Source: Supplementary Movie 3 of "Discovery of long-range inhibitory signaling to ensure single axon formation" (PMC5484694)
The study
The authors culture hippocampal neurons from embryonic day 15 mice. At the stage filmed, a neuron has one long axon and several short minor neurites. They apply substances from a micropipette to the axon terminal and image signalling in the rest of the same living cell.

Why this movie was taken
It is the control, with PBS (buffer only) applied locally to the axon terminal; a companion movie uses the neurotrophin NT-3. The neuron, at 3 to 4 days in culture, expresses Raichu-RhoA-CR, a FRET sensor that reports the balance of RhoA activation and inactivation. Pseudocolour shows the ratio of mRuby2 to Clover emission (FRET efficiency), used as a measure of RhoA activity; it is not a plain fluorescence image. Single panel, widefield or spinning-disk type not stated, 20x objective. Frames were taken every 20 s; the file has 7 frames. No clock, colour scale, scale bar or pipette mark is visible in the frames supplied, so the exact time relative to application is unsure.

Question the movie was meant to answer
Does the RhoA sensor signal change anywhere in the neuron during local application of PBS to the axon terminal, and if so where and when?

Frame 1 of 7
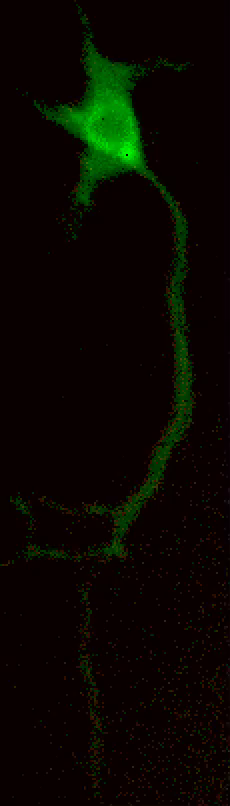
This hippocampal neuron has already polarized: its soma keeps four or so short minor neurites and sends out one much longer process, the axon, which branches far from the cell body. A fainter thread beyond the branch is probably its distal continuation, although a gap leaves the link and the true terminal unsure.

RhoA is switched on by GEFs, which load it with GTP, and off by GAPs. In neurons generally, active RhoA drives Rho-kinase and actomyosin contraction, restraining neurite growth [PMC4179426], so its activation in the soma or minor neurites could help keep a single axon. In Raichu-type sensors, GTP-loaded RhoA binds a tethered effector domain, bringing Clover and mRuby2 together and raising FRET.

NT-3 can activate Trk receptors at a terminal and so might send a signal back to the soma; PBS carries no such ligand, so this control tests whether flow, pressure or imaging alone alters RhoA.

At the start, the soma, the thicker minor neurites and the core of the axon share a similar ratio, with no clear RhoA hotspot. The brighter perinuclear patch near the axon base has the same ratio as the rest of the soma, so it probably reflects thicker cytoplasm or more sensor. Scattered high-ratio values lie mostly along one flank of the axon and of the minor neurite on the axon side, as slight channel misalignment would give; those in the thin distal branches cannot be separated from similar values in the cell-free background. This is the earliest available reference, not necessarily a pre-application baseline. The 20 s spacing is nominal: the NT-3 companion, described with the same interval, carries a clock that skips ahead and ends at 5 min 3 s.

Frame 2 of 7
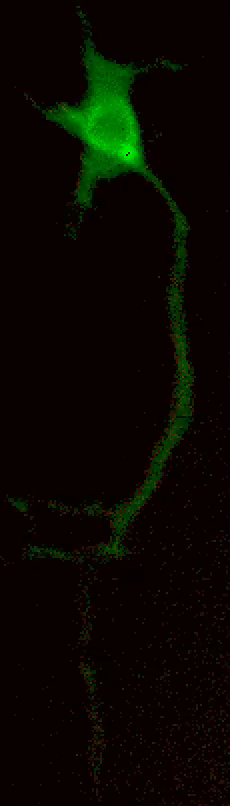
RhoA activity holds steady across this nominal 20 s interval, so its GEFs and GAPs are probably still in balance. The soma, the thicker minor neurites and the core of the axon shaft keep the same ratio as before, and no change spreads from the distal axon toward the cell body. The perinuclear patch beside the axon base persists without a clear shift in ratio, which fits thicker cytoplasm or more sensor there better than a burst of RhoA activation. Individual off-ratio values come and go, but most high-ratio ones stay on the same flank of the axon and of the minor neurite on the axon side. A shared direction on two separate processes points to slight channel misalignment at thin edges, rather than to local RhoA activation.

The minor neurites also neither retract nor extend visibly, so there is no sign of a surge in actomyosin contraction. In other neurons, calcium signals can cross such distances within seconds, whereas fast retrograde carriers in hippocampal axons move at about 1 to 2.5 µm/s [PMC5427517] and would need longer. With the application time unknown, this interval cannot exclude a slower response.

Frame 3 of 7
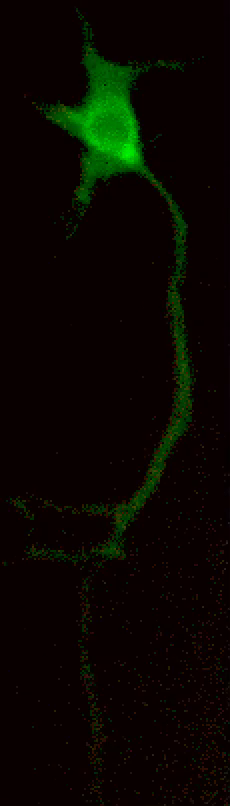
RhoA activity in the soma still shows no lasting rise or fall, nominally 40 s after the first frame. The thicker minor neurites and the core of the axon shaft also keep their ratio, and no front of altered activity travels back from the distal axon. High-ratio pixels along the axon again favour the same flank and do not build up into a front. In the thin outer part of the minor neurite facing away from the axon base they become about twice as numerous, although most of that neurite keeps its ratio. Its lamella is thin there, so membrane movement between the two channel exposures is the likelier cause, but a weak local RhoA rise cannot be ruled out.

The perinuclear patch beside the axon base holds its position and ratio. The sensor is sparser over the nucleus and denser around it, so the patch may be a Golgi-rich region where sensor collects, although no organelle marker confirms this. The minor neurite on the axon side of the soma rounds up slightly at its swollen end, which becomes a little brighter, but it does not clearly retract. RhoA cycling in the cell body therefore probably stays near steady state, with no detectable response to buffer or imaging so far.

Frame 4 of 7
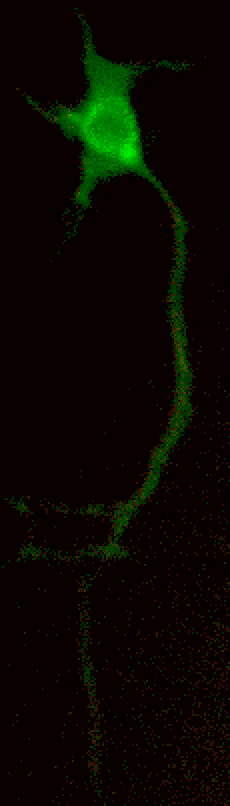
The neuron's RhoA balance still shows no cell-wide shift, nominally 60 s into the movie: the soma, thicker minor neurites and axon core keep their ratio, and no altered activity travels back from the distal axon. The perinuclear patch beside the axon base also holds. If this control was assembled like its NT-3 companion, whose clock jumps by 100 s at this point, the interval could be longer than 20 s.

The minor neurite on the side of the soma facing away from the axon base does remodel. Its broad outer part becomes shorter and blunter, and a thin thread beyond it is now easier to follow. Sparse signal lay near this path before, and faint signal rises at the same time in the axon branches and even in cell-free medium, so the thread was probably already there, rather than a newly grown filopodium. The swollen end of the minor neurite on the axon side also becomes brighter and more compact. Small growth-cone-like ends commonly reshape as actin assembles and flows back, so both changes are probably local remodelling, though a focus change could contribute. A few high-ratio pixels sit at the base and dim edge of the outward neurite without extending into the soma, so nothing here links the shape changes to RhoA activation or to buffer at the axon.

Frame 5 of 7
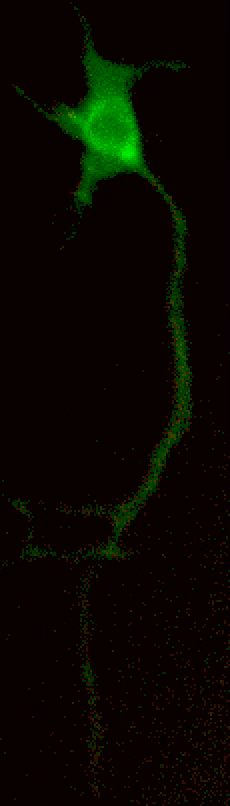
RhoA activity still holds near steady state, nominally 80 s into the movie. The soma, thicker minor neurites and axon core keep their ratio, and no altered activity travels back from the distal axon.

The minor neurite facing away from the axon base keeps its blunt outer part, and its thin thread is now more continuous along the same path. This supports the earlier view that the thread was already there, and its slightly farther reach is too small to show outgrowth. More sensor entering the thread or a small focus change could make it clearer.

A small cluster of high-ratio pixels near this neurite's base stays in place from the previous frame and grows a little, while the minor neurite on the axon side is speckled only along its usual flank. Channel misalignment probably explains the flank, and membrane moving between the two channel exposures could explain the cluster. A tiny local RhoA rise remains possible, but it does not spread into the soma.

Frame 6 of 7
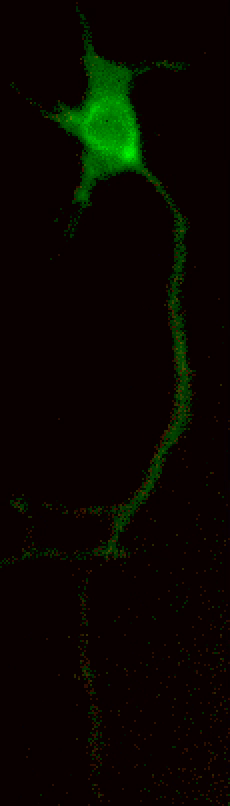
RhoA cycling remains near steady state, nominally 100 s into the movie: the soma, thicker minor neurites and axon core keep their ratio, the perinuclear patch stays beside the axon base, and no altered activity travels back from the distal axon.

The thin thread of the minor neurite facing away from the axon base breaks up into sparse signal again along the same path, but its far end stays lit. Its clearer appearance in the previous frame therefore probably reflected focus or sensor signal near the detection limit, not growth, and its fading now is not evidence of retraction. The distal axon and its side branches also look sparser. The cell-free medium loses its scattered signal at the same time, and the soma dims by only about 2%, so a drop in background lifting fewer faint pixels above threshold explains this better than loss of sensor or of the branches.

The high-ratio cluster near that minor neurite's base shrinks instead of spreading, which weakens the case for local RhoA activation. The minor neurite on the axon side stays speckled along the same edge, as channel misalignment would produce. Nothing here points to a buffer response.

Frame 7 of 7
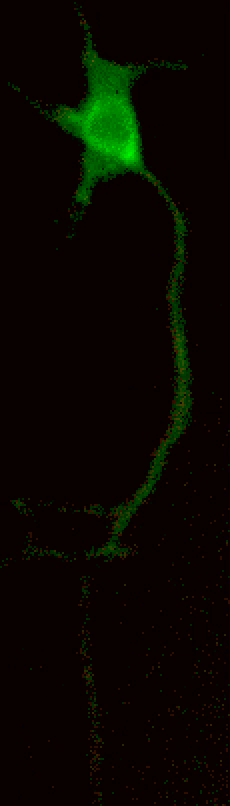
RhoA activation and inactivation in the soma still look balanced, nominally 120 s into the movie. The thicker minor neurites and axon core keep their ratio too, and no altered activity travels back from the distal axon. The perinuclear patch spreads slightly along the soma edge without changing ratio, which fits sensor-rich cytoplasm or organelles shifting a little, or a small focus change.

The minor neurite on the axon side keeps its bright swollen end and its reach, so it does not retract. The thread of the outward-facing neurite is partly lit again, as expected of a process near the detection limit. High-ratio pixels return in the thin outer part of that neurite, as numerous as before they thinned out, but do not enter the soma. The axon's side branches fade slightly further, together with the cell-free background.

Over these seven frames, then, buffer flow and imaging produce no detectable RhoA response in the soma, thicker minor neurites or axon core. The NT-3 companion does shift: its soma moves to a higher ratio by 22 s and stays there to 5 min 3 s, which is hard to blame on application alone. The soma here sits almost wholly in one display step, so a small change could be hidden, and the thin distal axon is too dim to judge. In other hippocampal neurons, Rho-kinase-dependent retraction is first detectable about 2 min after stimulation [PMC4179426], so stable neurites over a nominal two minutes say little on their own.

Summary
RhoA cycles between a GTP-bound form, loaded by GEFs, and an inactive form restored by GAPs. In other neurons, active RhoA drives Rho-kinase and actomyosin contraction, which restrains neurite growth [PMC4179426]. Raichu-RhoA-CR reports this balance as FRET. The neuron is already polarized, with several short minor neurites and one long, branched axon.

Through all seven frames (nominally 0 to 120 s), the soma, the thicker minor neurites and the axon core keep a similar ratio, so GEF and GAP activity probably stays balanced. No altered activity travels from the distal axon toward the soma. A perinuclear patch beside the axon base persists, probably marking thicker or sensor-rich cytoplasm.

Between frames 3 and 4, the minor neurite facing away from the axon base becomes blunter, and the thread beyond it is easier to follow. The thread is most continuous in frame 5, sparser in frame 6 and partly lit again in frame 7. The swollen end of the minor neurite on the axon side becomes brighter and more compact by frame 4 and stays so. The thin axon branches look sparser in frames 6 and 7 as the cell-free background also falls, so imaging conditions probably explain this. None of these changes is accompanied by a spreading RhoA response.

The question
No sustained or spreading change in RhoA sensor signal is visible in the soma, thicker minor neurites or axon core, so there is no response to locate or time there. In the NT-3 companion, the soma shifts to a higher ratio by 22 s and stays there to 5 min 3 s, so a change of that kind would have been visible. High-ratio pixels along one flank of the axon and of one minor neurite keep the same side throughout, as channel misalignment would give. In the thin outer part of the outward-facing minor neurite they are more numerous from frame 3 on, fewer in frame 6 and back in frame 7; they do not spread to the soma, but a weak local rise cannot be excluded.

The movie answers the question partly. The distal axon is too dim to judge, and nearly the whole soma falls in one display step, so a small change could be hidden. Application time, pipette position and colour scale are not shown, so no pre-application baseline can be identified and a brief or later response remains possible. The elapsed time is also unsure: the companion, described with the same 20 s interval, skips from 42 s to 2 min 22 s between its third and fourth frames.

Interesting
First, the sensor-rich perinuclear patch lies beside the axon base in every frame. It could be Golgi or another membrane-rich region oriented toward the axon, or simply thicker cytoplasm. In cultured hippocampal neurons the axon usually forms from the neurite nearest the centrosome [PMC1636330], which fits but does not identify it. The NT-3 companion also has a bright patch near the axon side of its soma, and its ratio rises there. Golgi and centrosome markers with a volume dye, across many neurons, would test this.

Second, two minor neurites reshape between frames 3 and 4 while the soma's ratio holds. Local actin turnover may remodel their ends without a cell-wide RhoA change. Confidence is moderate to low because focus may contribute. Faster confocal imaging with LifeAct and a membrane marker, with and without a Rho-kinase inhibitor, would help.

Third, the soma and the axon core show similar ratios, so polarity at this stage may not require a large standing RhoA difference between them. Confidence is low: the dimmer axon carries more scattered high-ratio values, especially at its edges and toward the distal end where the background shows the same bias, the scale is unknown, and a widefield-like signal could hide membrane-restricted activity. Calibrated ratios, a binding-deficient sensor and RhoA inhibition or activation would test it.

